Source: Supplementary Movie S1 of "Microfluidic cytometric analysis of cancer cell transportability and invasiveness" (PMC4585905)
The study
The authors build a microfluidic chip in which suspended breast epithelial and breast cancer cells pass first through a deterministic lateral displacement (DLD) array of tilted rows of posts, then into a second region of barriers with narrowing gaps, to study cell size and mechanical properties.

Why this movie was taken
It is part of the basic description of the device and shows the DLD region in use. One transmitted-light grey-scale view, no fluorescent marker. The regular outlined triangles are fixed microposts, with sides of 30 µm and gaps of 30 µm; the tilt of the rows increases along the device from 2.9° to 14.7°. Cells are carried in medium; the methods give 0.5 µL/min for the cell inlet and 10 µL/min for the medium. The cell line in this movie is not stated (the chip was first demonstrated with MCF-7 cells). No clock, frame interval, flow arrow or scale bar is given; the posts can serve as a size reference.

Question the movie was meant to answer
What paths do suspended cells of different sizes take through the tilted post array?

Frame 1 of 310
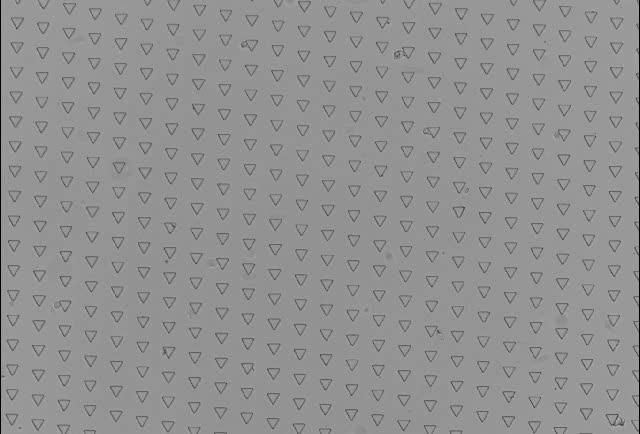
Suspended breast epithelial or breast cancer cells are being carried through a deterministic lateral displacement array, where hydrodynamics and contact with the posts sort them passively. Detached cells round up as cortical actomyosin tension pulls the membrane toward a sphere, so diameter largely sets their path. In such arrays, a cell small enough to stay within the thin stream beside a post zigzags between rows and keeps the average flow direction. A larger cell has its centre pushed outside that stream, so it is bumped at each post and follows the tilt. Steeper tilt raises the critical size, and a soft cell that deforms can behave as a smaller one. The experiment asks which path cells of each size take.

Here the rows step by roughly 11°, which suggests a steeper section of the device. The array is sparsely loaded: a few rounded cells, about half a post side or roughly 15 µm across, lie singly, with a small cluster in the upper part and a clump at the lower right corner. Several touch the left-hand corner of a post, as expected if flow comes from the left and cells are bumping or have stuck there. One frame cannot separate these or show direction. Smaller specks are probably debris, and faint blurs may be out-of-focus or moving cells.

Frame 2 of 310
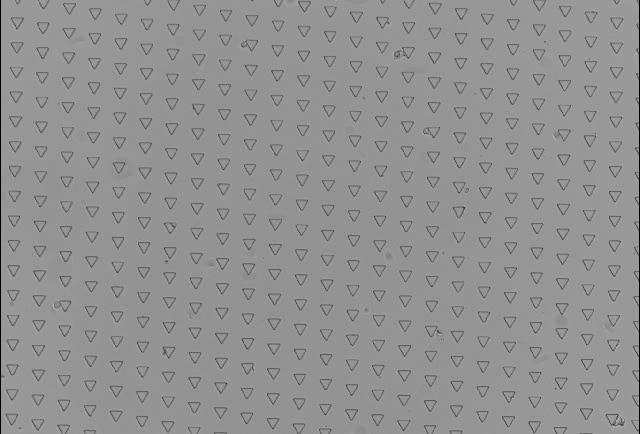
The system shows no new state here, and this stillness says little about adhesion. The rounded cells resting against the posts, the small cluster in the upper part and the clump at the lower right corner all hold their contacts. So do the faint streaks drawn out along the open lanes, which keep both place and shape. A suspended cell blurred by its own motion cannot stay frozen in mid-gap while medium flows, so this is most likely the same image shown again rather than paused flow or cells gripping the posts.

The streaks are probably cells already in transit between posts, because they lie along the lanes and are longer than a rounded cell is wide. The softer, rounder blurs are more likely out-of-focus material on the channel surfaces. Which post-side cells are retained and which are only caught in the middle of a bump cannot be told yet, and neither the sorting nor the flow direction is shown.

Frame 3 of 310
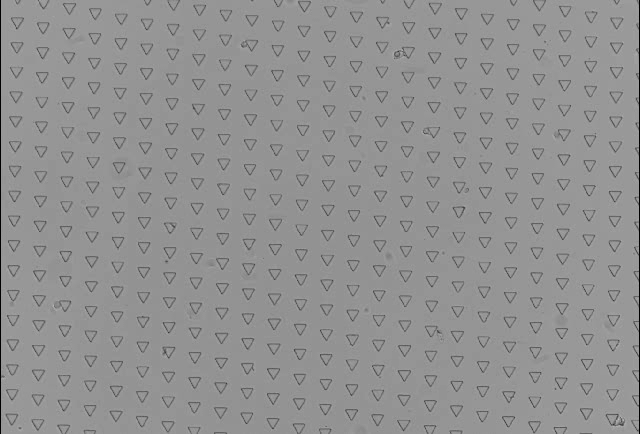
The system did not visibly change over this step. The cells against the posts, the upper cluster, the lower-right clump and even the elongated streaks in the lanes are all exactly where they were, so this is most likely a further repeat of one image. It adds no evidence that any cell is adhering. A cell in mid-bump, a cell stuck to its post and a cell crossing a gap would all look equally still.

Nothing can yet be said about how size sets a path. That needs a freely suspended cell followed across several posts, which would also reveal the flow direction and show which of the post-side cells hold against moving medium.

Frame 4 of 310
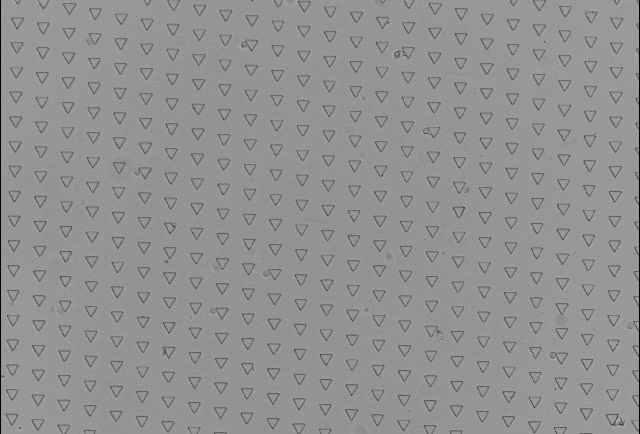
Medium is flowing through the array and carrying cells with it, so the stillness of the first three frames came from repeated images. Two rounded cells that rested against posts, one toward the lower left and one toward the upper right, have left their corners. Each is probably the faint smear now lying just beside or below the same post's slanted face, on the tip side. At least four others sit singly at the left corners of posts that were empty before, while new streaks lie in the gaps.

The upper-left cell, the small cluster and the cell at the post in the upper right-centre kept their contacts, which now supports adhesion or trapping against moving fluid. The newcomers' repeated position fits cells slowing where the stream divides at a post's upstream corner, suggesting flow from the left. They are roughly 15 µm across. One real step is too short to tell bumping from zigzagging.

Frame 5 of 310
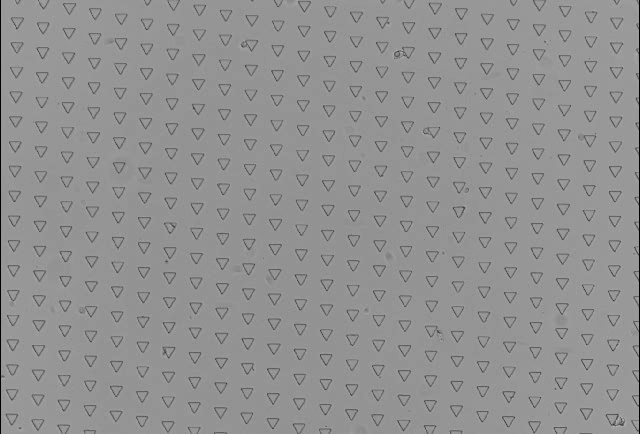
Two cells have now completed a bump, giving the first direct evidence of left-to-right transport along the tilt. The lower-left and upper-right cells that slid off their posts in the last frame are at the left corners of the next posts, one column to the right and one step down the same slanted rows. Each probably had its centre held outside the thin stream that hugs the post, so it was carried past the tip and met the next post in its own row.

All four cells that had appeared singly at posts are gone from those corners, so stops there are brief, consistent with slowing where the stream divides. Two faint cells, one in the upper left and one left of centre, are drawn out along the lanes, which suggests faster travel in the gaps.

The upper-left cell, the cluster, the upper right-centre cell and the lower-right clump still hold against this flow, so they are probably lodged or weakly stuck. One step cannot show whether the two bumping cells will keep to their rows.

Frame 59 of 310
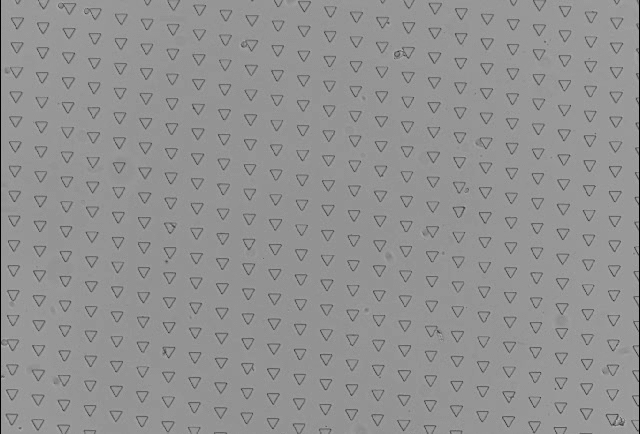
Both classic paths through the array have now been seen, in cells that all look roughly 15 µm across. One cell, starting left of centre, was bumped past about 16 successive posts and kept to one slanted row almost to the right edge. The lower-left cell seen bumping earlier behaved differently. It followed its row for about seven posts, paused near frame 25 with its centre high on a post's left corner, then passed over the flat top instead of below the tip and joined the next row up. It stepped up again near frame 49. Its centre probably lay close to the edge of the thin stream beside the post, so small differences in approach decided each outcome. Such irregular alternation is called mixed mode and marks particles near the critical size (PMC12113680).

The upper right-centre cell held its post until about frame 52, then advanced post by post down its row, so its adhesion or trapping was reversible. The upper-left cell, upper cluster and lower-right clump remain lodged, and two cells now sit at neighbouring posts near the top left.

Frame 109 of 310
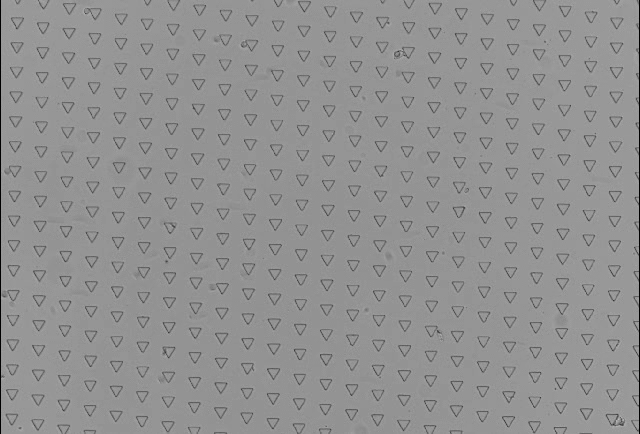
Traffic has roughly doubled, and bumping and zigzagging cells now travel side by side. A cell in the lower left kept to one slanted row past about 13 posts before leaving at the bottom. Three cells on neighbouring rows in the left half crossed to the next posts together just before this moment and have since moved on. They blurred into streaks in the gaps and sharpened at the next left corners. Flow is probably fastest in mid-gap and slows where it divides at a corner, giving each cell a stop-and-go rhythm of about three frames per post.

Other cells change rows. One in the upper left bumped past a few posts around frames 67 to 77, then streaked on nearly level and gained on its row. One entering at the left edge did likewise near frame 100, passing level with a post's flat top. Their centres probably fell inside the thin stream beside that post, so they kept closer to the average flow direction.

One of the two cells near the top left has gone, so it was transient. Its neighbour, the upper-left cell, the cluster and the lower-right clump remain lodged.

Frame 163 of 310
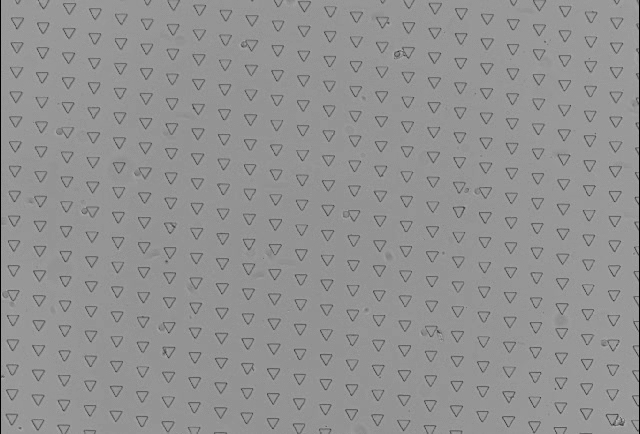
The array is at its busiest around frames 120 to 150, with about 30 cells in view, and the two routes are easy to tell apart. One roughly 15 µm cell stayed on a single slanted row past about 13 posts to the right edge by frame 157. Between frames 149 and 160, two cells on the upstream and right-hand side of other rows paused at left corners, slipped over the next post's flat top and held a nearly level course for several posts, which is zigzag motion. The row-keepers lie mostly in the lower half of the field and the row-changers mostly in the upper half, as expected if displaced cells have already been carried down the tilt.

Cells on the same route still move independently. In the left half, one was carried to a second post, paused, and is now a streak approaching a third, while a neighbour made the first step and still sits there. At mid-right, a cell skirted a small lodged particle and reached the next corner on its row.

The remaining cell near the top left has gone after about 100 frames at its post, so it was held only temporarily. The upper-left cell, cluster and lower-right clump persist.

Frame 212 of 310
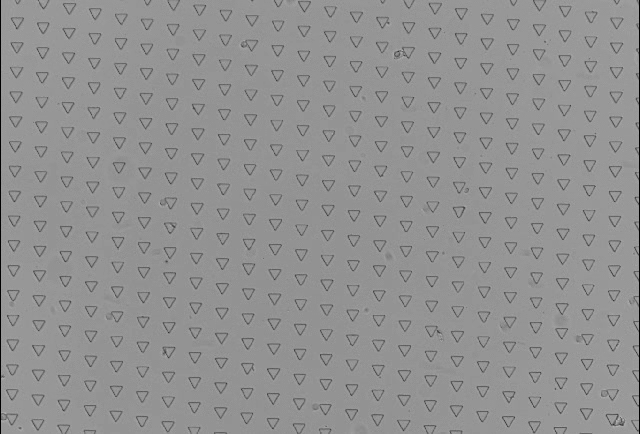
Bump-mode transport continues, and the way a cell gets past a post is now visible. Shortly before this moment, a roughly 15 µm cell at the lower right rested on a post's left corner, then slid down the slanted upstream face toward the downward tip. It now sits at the next post on the same row. Another cell, entering at the left edge near frame 163, has repeated this for about 19 posts without leaving its row. Each post probably pushes the cell's centre toward the tip side, so the small drops add up to the row's tilt.

Other cells escape on the opposite side. One at the far right bumped past two posts, reached the next left corner near frame 211 and is now a streak level with that post's flat top. One near the middle made the same change a few frames earlier. The side on which the cell's centre passes the left corner therefore sets its route.

A cell has been held at the lower left edge for about 20 frames. The upper-left cell, cluster and lower-right clump stay lodged, and traffic past them is thinning from its peak.

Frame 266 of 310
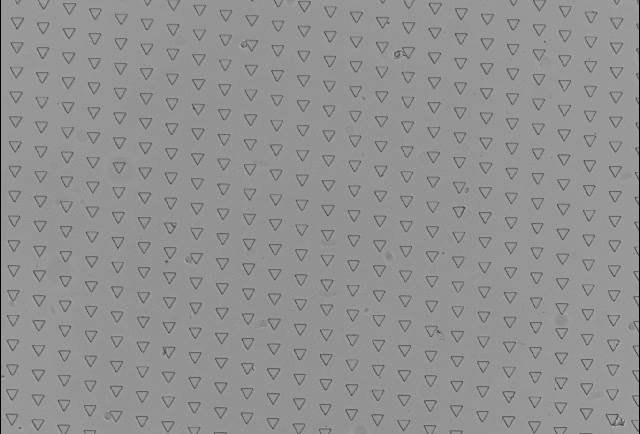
Bumping and zigzagging cells continue to run side by side as traffic thins. A cell that entered at the left edge near frame 200 had kept its slanted row past about 23 posts by frame 262, so bump mode holds across almost the whole field. Just right of centre in the left half, two roughly 15 µm cells each left a post's left corner, passed below its tip, paused at the next corner on the same row, and are now streaks below that second post. A third cell has just come to rest one post along its row.

Others keep nearly level with the flow. One in the upper right-centre passed over flat tops near frames 254 and 263, rising by about two rows over eight posts. In the left half, another followed its row for one post, rested near frame 265 flush with a post's flat top, and is now a streak along that top. Its centre probably lies within the thin stream beside the post. It is not clearly smaller than the bumping cells, so softness, height in the channel or off-centre approach could also explain it.

The upper-left cell, cluster and lower-right clump stay lodged.

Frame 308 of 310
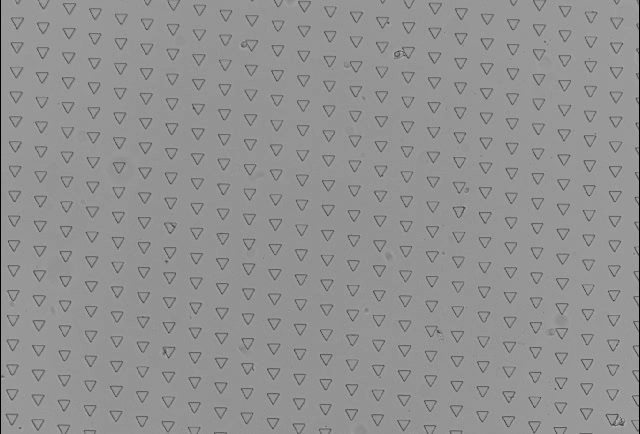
Only about four travelling cells remain in view, and they divide between the two routes. The two lowest, one in the left half and one at mid-right, are bumping down their slanted rows. The other two, in the left half and upper centre, look like bumpers at this instant because each has just passed below a tip, but both passed over a post's flat top near frame 302 and joined the row above. The cell seen beside a flat top near frame 266 also went on to bump at posts of the next row up, so its row change is real. One bumping cell had kept a single row across the whole field, about 24 posts, by frame 301.

For circular posts with 30 µm gaps at this tilt, the usual empirical rule (PMC12113680) gives a critical diameter near 19 µm. Triangular posts are known to reach the same critical size with a wider gap (PMC7770818), so a threshold closer to 15 µm is plausible. Cells of that size would then take either route on slight differences in size, stiffness or approach.

The upper-left cell, upper cluster and lower-right clump remain lodged, probably by adhesion.

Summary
Rounded breast epithelial or cancer cells, roughly 15 µm across, are carried left to right by the medium through rows tilted by about 11°. At each post the stream divides and a cell pauses briefly at the left corner. If it is swept past the downward tip it meets the next post on its slanted row; if it slips over the flat top it joins the row above. Frames 1–3 repeat one image, and movement is visible from frame 4. Bumping cells then held one row for long distances: about 16 posts by frame 59, 23 posts between frames 200 and 262, and the whole field, about 24 posts, between frames 230 and 301. Other cells changed rows from about frame 25 onward and kept closer to the flow direction. Traffic rose from about a dozen cells in view to about 30 near frames 120–150, then fell to about five. The upper-left cell, upper cluster and lower-right clump stayed lodged to the end. Times are frame numbers because the interval is unknown, and about one frame in three repeats the one before.

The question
The movie shows two paths clearly but does not tie them to measured size. Of 84 stretches followed for at least five posts, 33 kept their row, 23 rose by about one row or more, and the rest fell between, which suggests mixed motion. Row-keepers were mostly in the lower half of the field (30 of 33) and row-changers more often in the upper half (13 of 23). That fits displaced cells having been carried down the tilt, although where cells entered could also contribute. Both groups measured roughly 15 µm, and any size difference was too small and too dependent on how the cell edge was drawn to trust. Size is therefore the expected cause of the split, not a demonstrated one.

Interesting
1. Cells of similar apparent size take both routes, and one bumped past about seven posts before crossing over a flat top. This puts them near the critical size, below the 19 µm that the circular-post rule predicts. Triangular posts probably lower the threshold, while stiffness, height in the channel or approach may decide individual cases. The two routes are certain, the cause is not. Rigid beads of 12–20 µm, and cells softened with an actin inhibitor, would separate geometry from mechanics.

2. Waiting time at a post varies greatly and is reversible. Most travelling cells pause for two to four frames, but one near the upper right-centre stayed until about frame 52 and then bumped normally. Others stayed at the left edge (frames 37–78), near the top left (47–145) and at the lower left edge (190–241). Weak adhesion or a near-central approach could explain it. Timed high-speed tracking with and without an anti-adhesive coating or calcium chelation would test it.

3. A few cells and clumps stay lodged while others pass, and the upper cluster does not visibly grow. They could be more adhesive or damaged cells, with little cell-cell capture. Retention is certain, their identity a guess. Viability dyes and E-cadherin or integrin staining, with blocking antibodies, would help.

